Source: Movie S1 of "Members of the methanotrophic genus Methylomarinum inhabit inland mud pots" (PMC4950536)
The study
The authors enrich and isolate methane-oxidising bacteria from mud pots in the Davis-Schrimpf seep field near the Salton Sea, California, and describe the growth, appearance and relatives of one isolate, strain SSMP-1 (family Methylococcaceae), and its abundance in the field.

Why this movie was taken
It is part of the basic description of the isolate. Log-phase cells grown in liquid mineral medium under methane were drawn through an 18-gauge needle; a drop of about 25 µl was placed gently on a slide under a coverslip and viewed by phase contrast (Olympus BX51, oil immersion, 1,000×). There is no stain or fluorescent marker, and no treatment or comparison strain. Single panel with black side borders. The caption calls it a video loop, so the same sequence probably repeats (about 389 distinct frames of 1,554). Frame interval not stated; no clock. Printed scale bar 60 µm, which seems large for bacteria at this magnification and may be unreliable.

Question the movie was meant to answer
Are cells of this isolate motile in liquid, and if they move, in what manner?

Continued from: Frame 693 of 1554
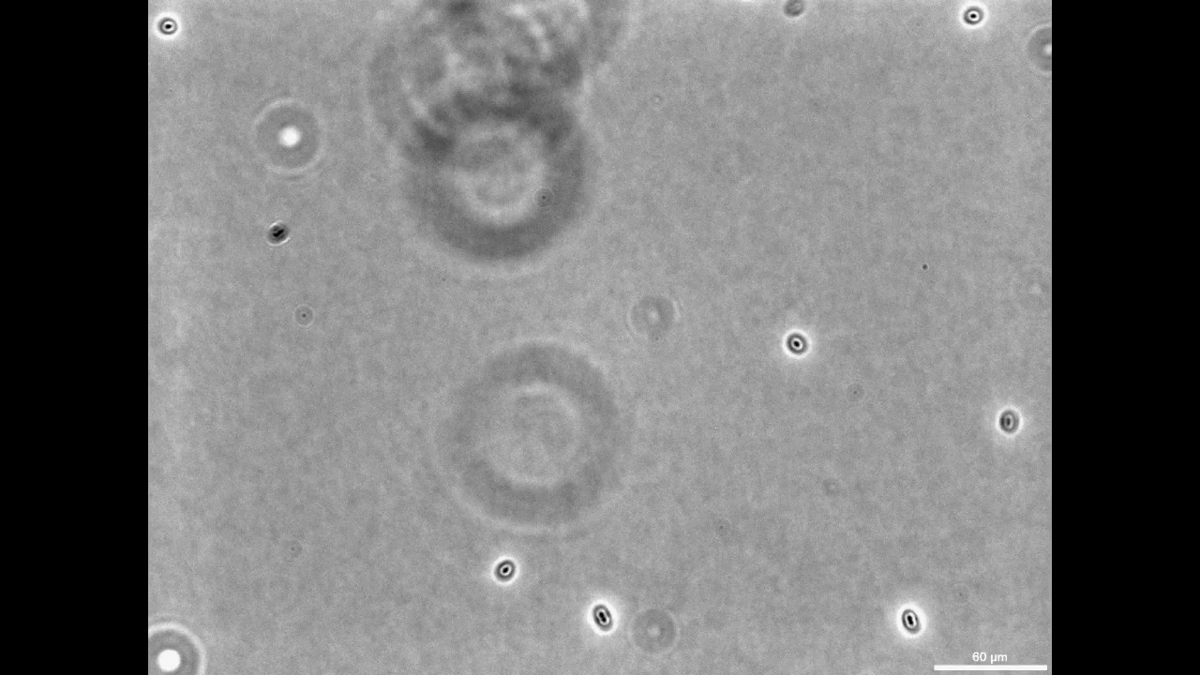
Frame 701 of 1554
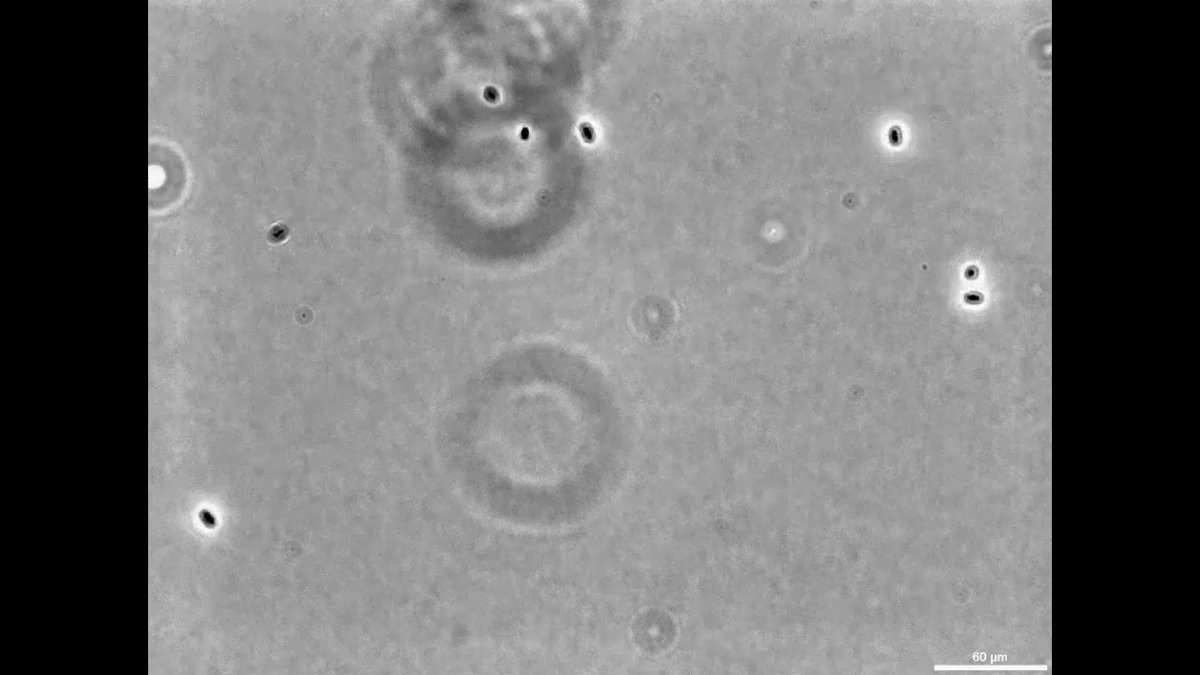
One cell of seven is moving on its own here: the middle cell of the three slides about one cell length away from one neighbour and toward the other, while both neighbours stay in place. That is the step I described earlier in this arrangement. The last group vanished all at once, and the three cells, the close pair and the solitary cells match the second field, so this is almost certainly replayed footage. The step therefore confirms my reading of it but adds no new swimmer, and the order of fields says nothing about how motility changes with time.

The other six sharpen together into dense ovals without shifting, so they are probably stuck to or resting near one glass surface. The close pair keeps the same centre-to-centre spacing as its overlapping rings resolve into a clear gap, supporting two separate cells rather than one dividing. The nearly round partner may be held end-on, perhaps by one pole.

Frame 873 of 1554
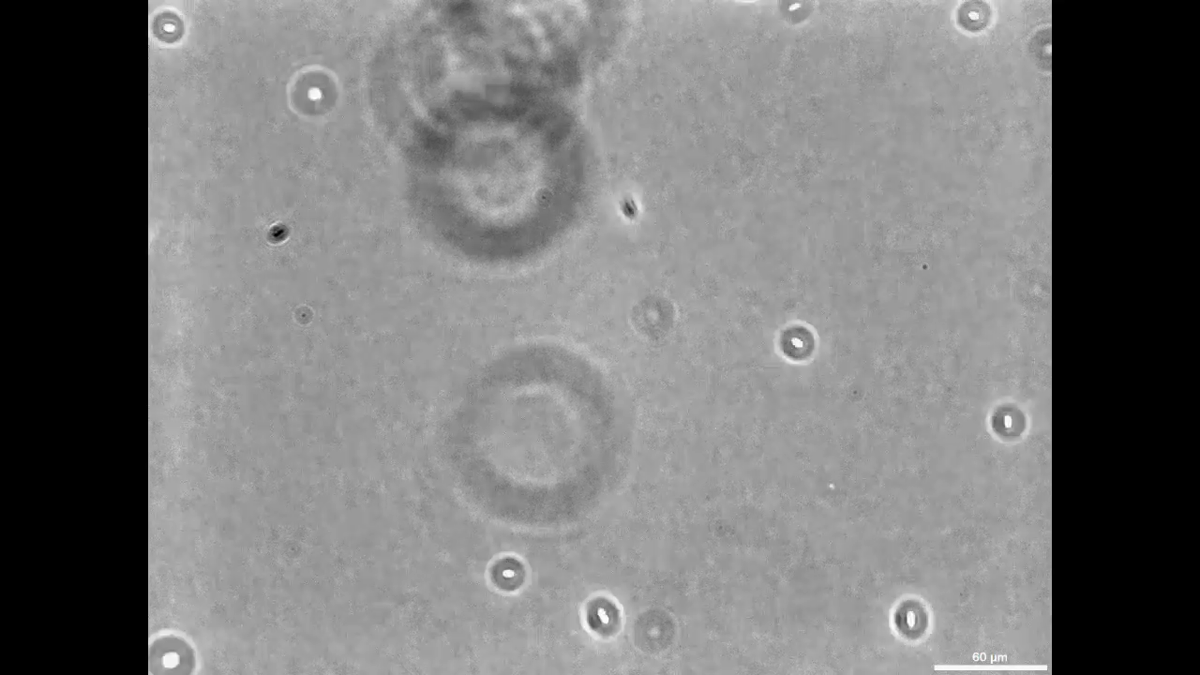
A single cell swims through the depth of the drop while the rest stay in place. The middle cell of the three leaves and then appears, one image per picture, on the left side of the field, around the lower blurred disc and finally beside the upper-right resting cell before going off over the top. It is at times a dark streak about twice a resting cell's length and at times a bright, defocused body, so it travels fast during one exposure and changes depth. Its ring near the upper right is as large as that of the stationary cell at the left edge, so it probably lies about as far from the focal plane as that cell. Because this replays the second field along the same path, it adds no swimmer.

The lower cell of the close pair dips one end slowly, then swings abruptly the other way between two pictures, while its partner stays put. This fits a loose attachment better than steady spinning by a tethered flagellum; Brownian rocking during a brief release or a reversing motor could give the sudden swing.

The whole group then gives way to ringed cells around one streaked, fainter cell, matching the third field and its swimmer, so probably another replay.

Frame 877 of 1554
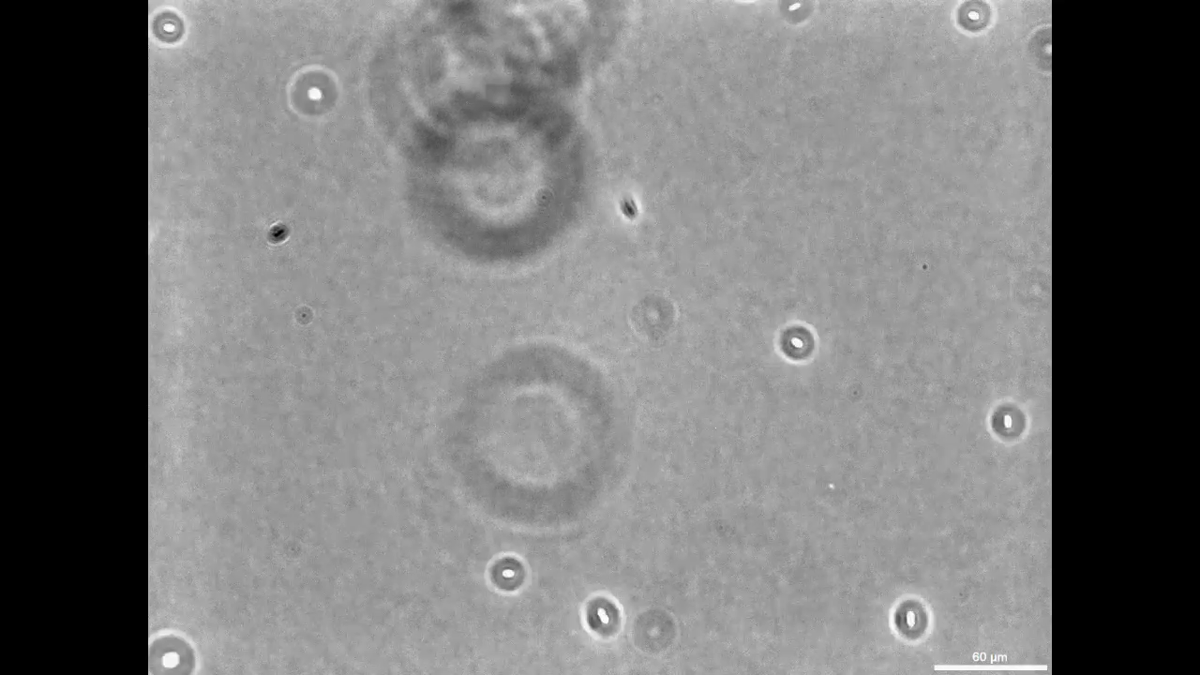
These few frames hold one picture of the group, so the swimmer's apparent stillness is not a pause and says nothing about its motor. The streaked, fainter cell has the place, angle and outline it had after its first step in the earlier showing, and the crisp, dark picture before that step is skipped, so this showing starts slightly later. Its streaking could be movement during the exposure, tilt or slight defocus; an unchanged outline cannot separate these while the same picture is held.

The bright, ringed cells, including the one at the upper left that crept slowly before, likewise cannot be judged for movement here. The swimmer's earlier displacement still stands as the evidence of motility.

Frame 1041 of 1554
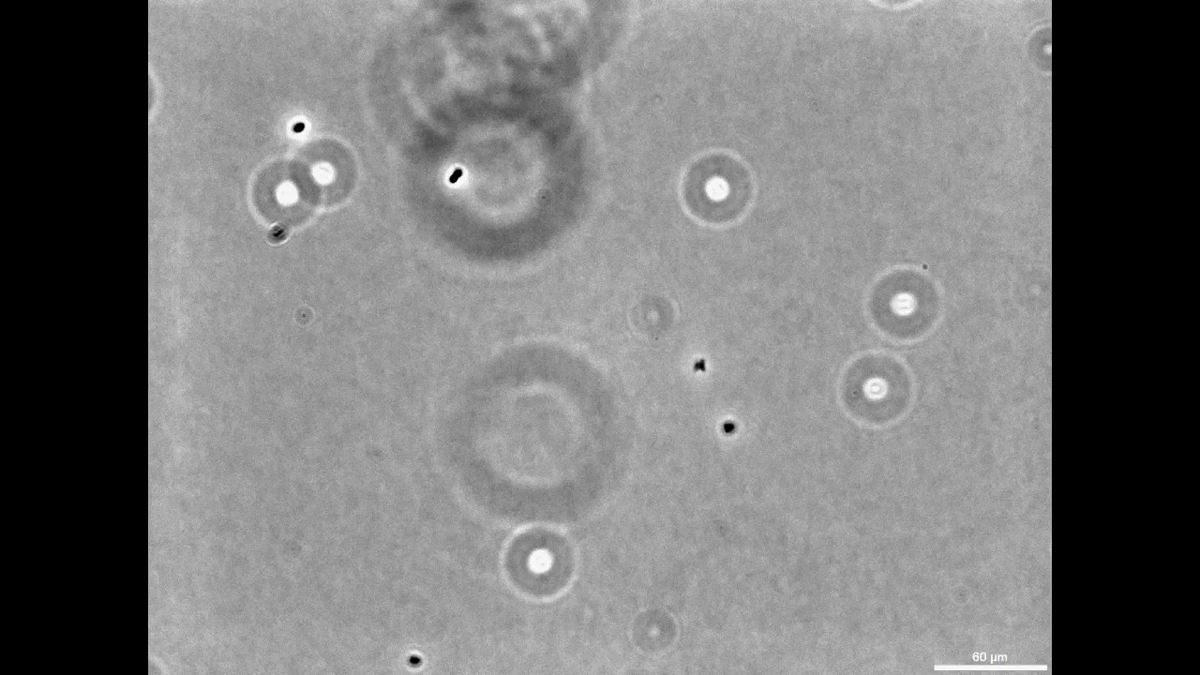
Swimming here is fast, three-dimensional and limited to one cell at a time. The streaked cell takes short steps and then runs of up to about fourteen cell lengths between pictures; it crosses to beyond the lower blurred disc, comes back over it and slows beside it as a crisp dark oval. It then climbs to within about two cell lengths of its old place and darts toward the top. Because it doubles back on a path that can be followed, steady flow cannot be carrying it. After about three empty pictures a cell, the same one or a second, enters at the lower left and leaves past the left edge as a long dark streak. Faint marks beside some images lie where the swimmer is next seen, so they are blended pictures rather than another cell.

The ringed cell at the upper left again creeps about three and a half cell lengths, wavering but keeping its general course, more like passive drift than Brownian wandering. Another strongly ringed cell at the lower left does not move, so it is probably stuck to glass.

The whole path matches the earlier showing, and the first group then returns all at once, its two-lobed cell still joined. This is replay and adds no new swimmers or evidence about division.

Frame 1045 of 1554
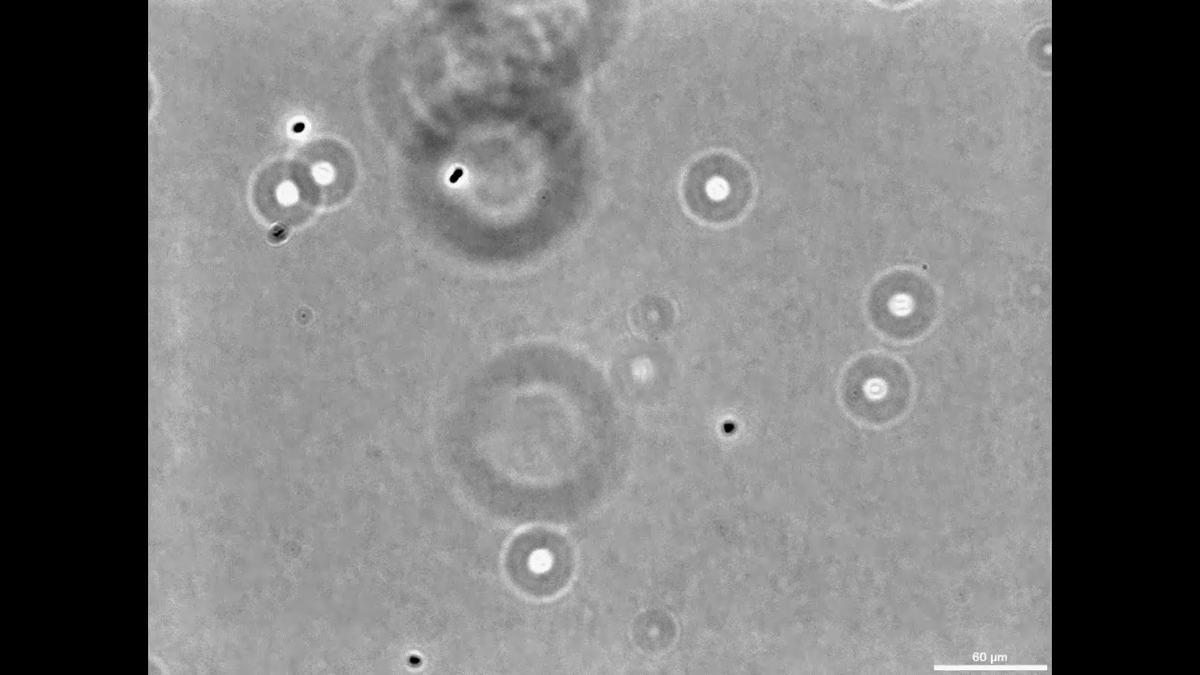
The irregular dark cell has now left its place, and a faint, bright, defocused cell appears about four cell lengths to one side, close to the large blurred disc. It is almost certainly the same cell, having swum sideways and out of the focal plane between two pictures, because this is one step of the path followed in the earlier showings. Its faintness could also come partly from movement during the exposure.

The dark cell nearest the departure point does not shift. The upper of the two ringed cells at the right slides only a small fraction of a cell length. Before its departure in the earlier showings it slid steadily the same way, so this is more likely the start of its own movement, or a yielding attachment, than Brownian jiggle. Fast, flagella-driven swimming remains probable, but this is a replay and adds no new swimmer.

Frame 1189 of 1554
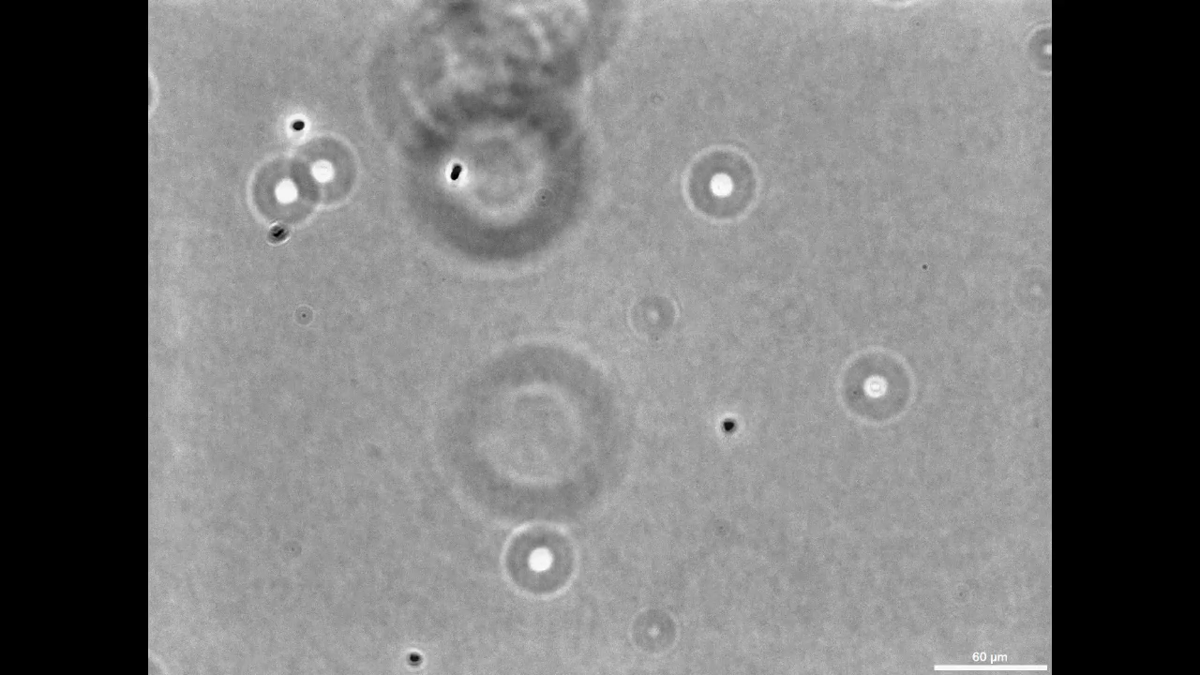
Swimming cells reach both layers where resting cells sit. The upper ringed cell at the right does not run at one depth: between its old place and the point about four cell lengths diagonally upward, it flashes to the side as a sharply focused dark cell, then is ringed again. The second bright cell then beside the stationary ringed cell is the irregular one, which goes on upward and leaves over the top. The later visitors near the upper right are the former ringed cell: defocused, then out of view for a few pictures, then, probably as the same cell, sharply focused and dark, and finally ringed beside the stationary ringed cell, gone by now. Flagellar swimming through the drop explains these changes of depth and heading best.

The two-lobed cell turns about fifteen degrees toward the vertical with its lobes still joined. Turning as a unit fits a dividing cell or an attached pair on a loose hold, probably by Brownian rotation. The ringed neighbour again creeps slightly sideways. The sequence matches earlier showings, so it is replay and adds no swimmers.

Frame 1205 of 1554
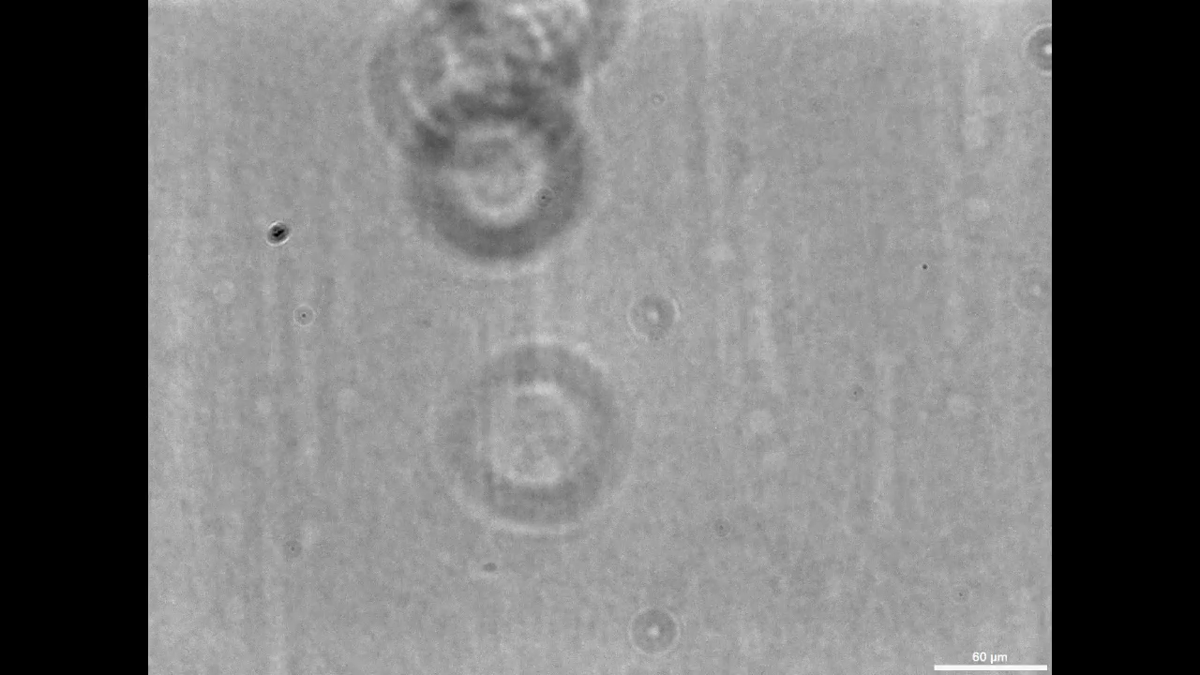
The cells are being carried by the slide rather than swimming. Cells in both focal layers shift together, first by about half a cell length and then by roughly eight more, keeping their spacing and angles. Another dark cell and a ringed cell enter at the top with them, then all sweep out of view, leaving pale parallel streaks along the direction of travel. The striped oval and blurred discs stay fixed, confirming that they are not part of the sample. This settles the earlier uncertainty: the first group disappears through a stage move, not simply a cut.

The shared movement fits cells resting on or near the two glass surfaces, but suspended cells would be carried too, so it does not prove attachment. Stage travel can smear cells, but the dark streaks seen earlier among unsmeared neighbours still point to individual swimming. The two-lobed cell leaves with no visible split, and the faint pale spots now present cannot be identified as cells.

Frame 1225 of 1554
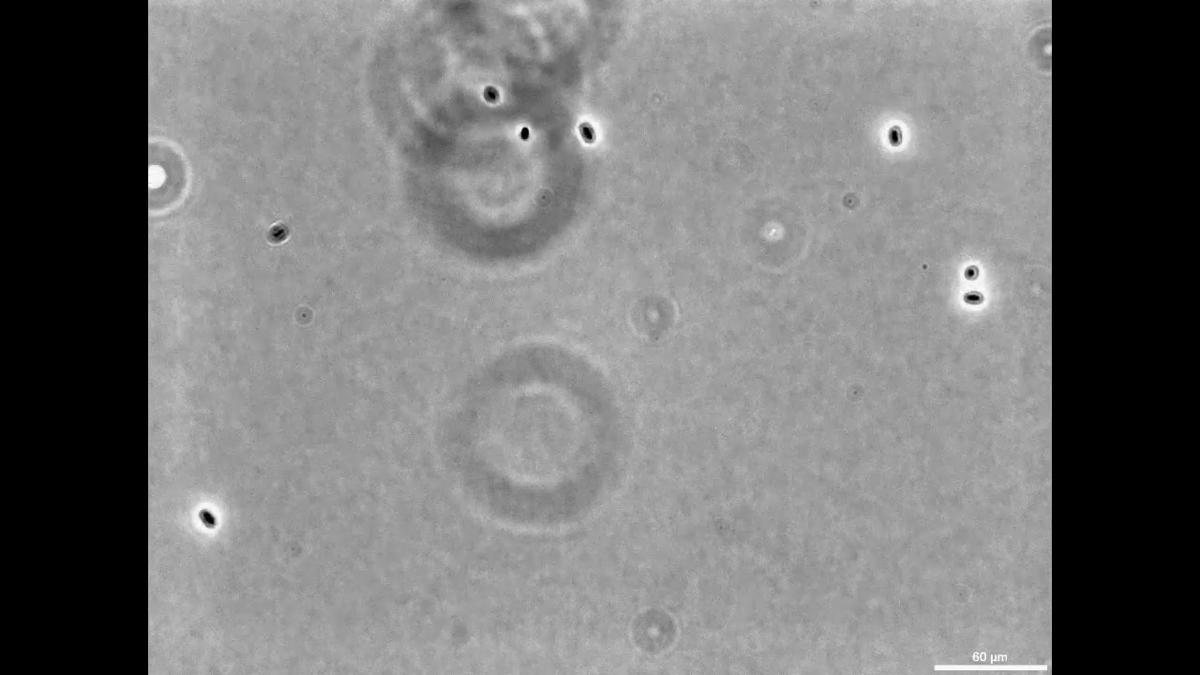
Swimmers also move through a crowded group of resting cells shown briefly here. One ringed cell near its lower right is gone in the next picture as a bright, elongated streak appears at the right edge, roughly fourteen cell lengths away. It is probably the same cell swimming fast, though no intermediate positions are visible. A small ringed cell at the left moves about two cell lengths and weakens, while nearby cells hold position; independent movement fits flagellar swimming better than another slide shift.

One correction: several pale spots I could not identify just before were these ringed cells at the same places, so this is where the stage move ended.

The second field then returns at once, and its middle cell again steps about one cell length away from its right-hand neighbour. This is probably replay and adds no new swimmer. As most cells come into focus, the left-edge cell's ring widens, confirming that it rests at another depth.

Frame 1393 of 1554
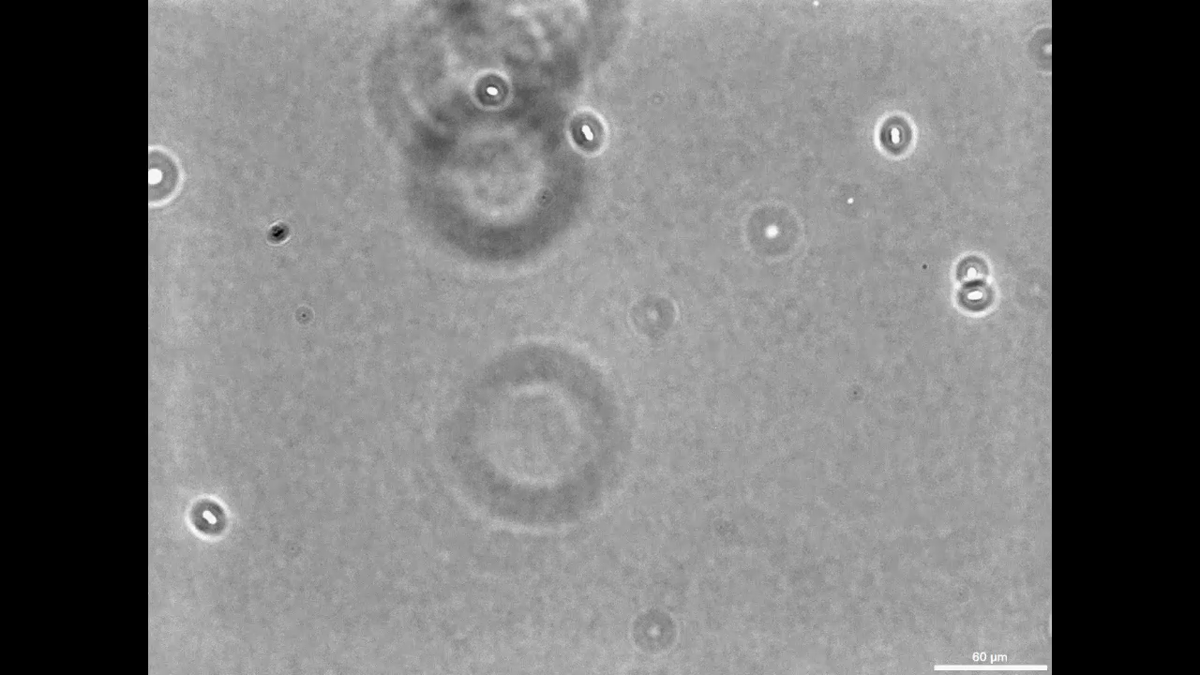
A lone cell swims through resting neighbours: the middle cell of the three leaves, and one moving cell is then present in each picture, near the left edge, over and beside the lower blurred disc, and finally beside the upper-right resting cell before it goes off over the top. It repeats the path followed before, with runs, sharp changes of heading and a slower spell at the disc. It passes from dark and narrow to bright and defocused, so it also changes depth. Some images look curved, which fits a turning path during the exposure or the body wobbling against rotating flagella; flagella remain unseen. The lower cell of the close pair rocks again while its partner stays put.

Faint marks that accompany some moving images lie where the cell is seen in the next picture, so they are blended video frames and not a second swimmer. The strongly doubled or striped shapes are different: they are probably the defocus fringes of one smeared cell, so movement during the exposure remains a good reading of them.

The resting cells finally turn bright and ringed while the left-edge cell's ring narrows, so focus moved toward its layer. This is replay and adds no new swimmer.

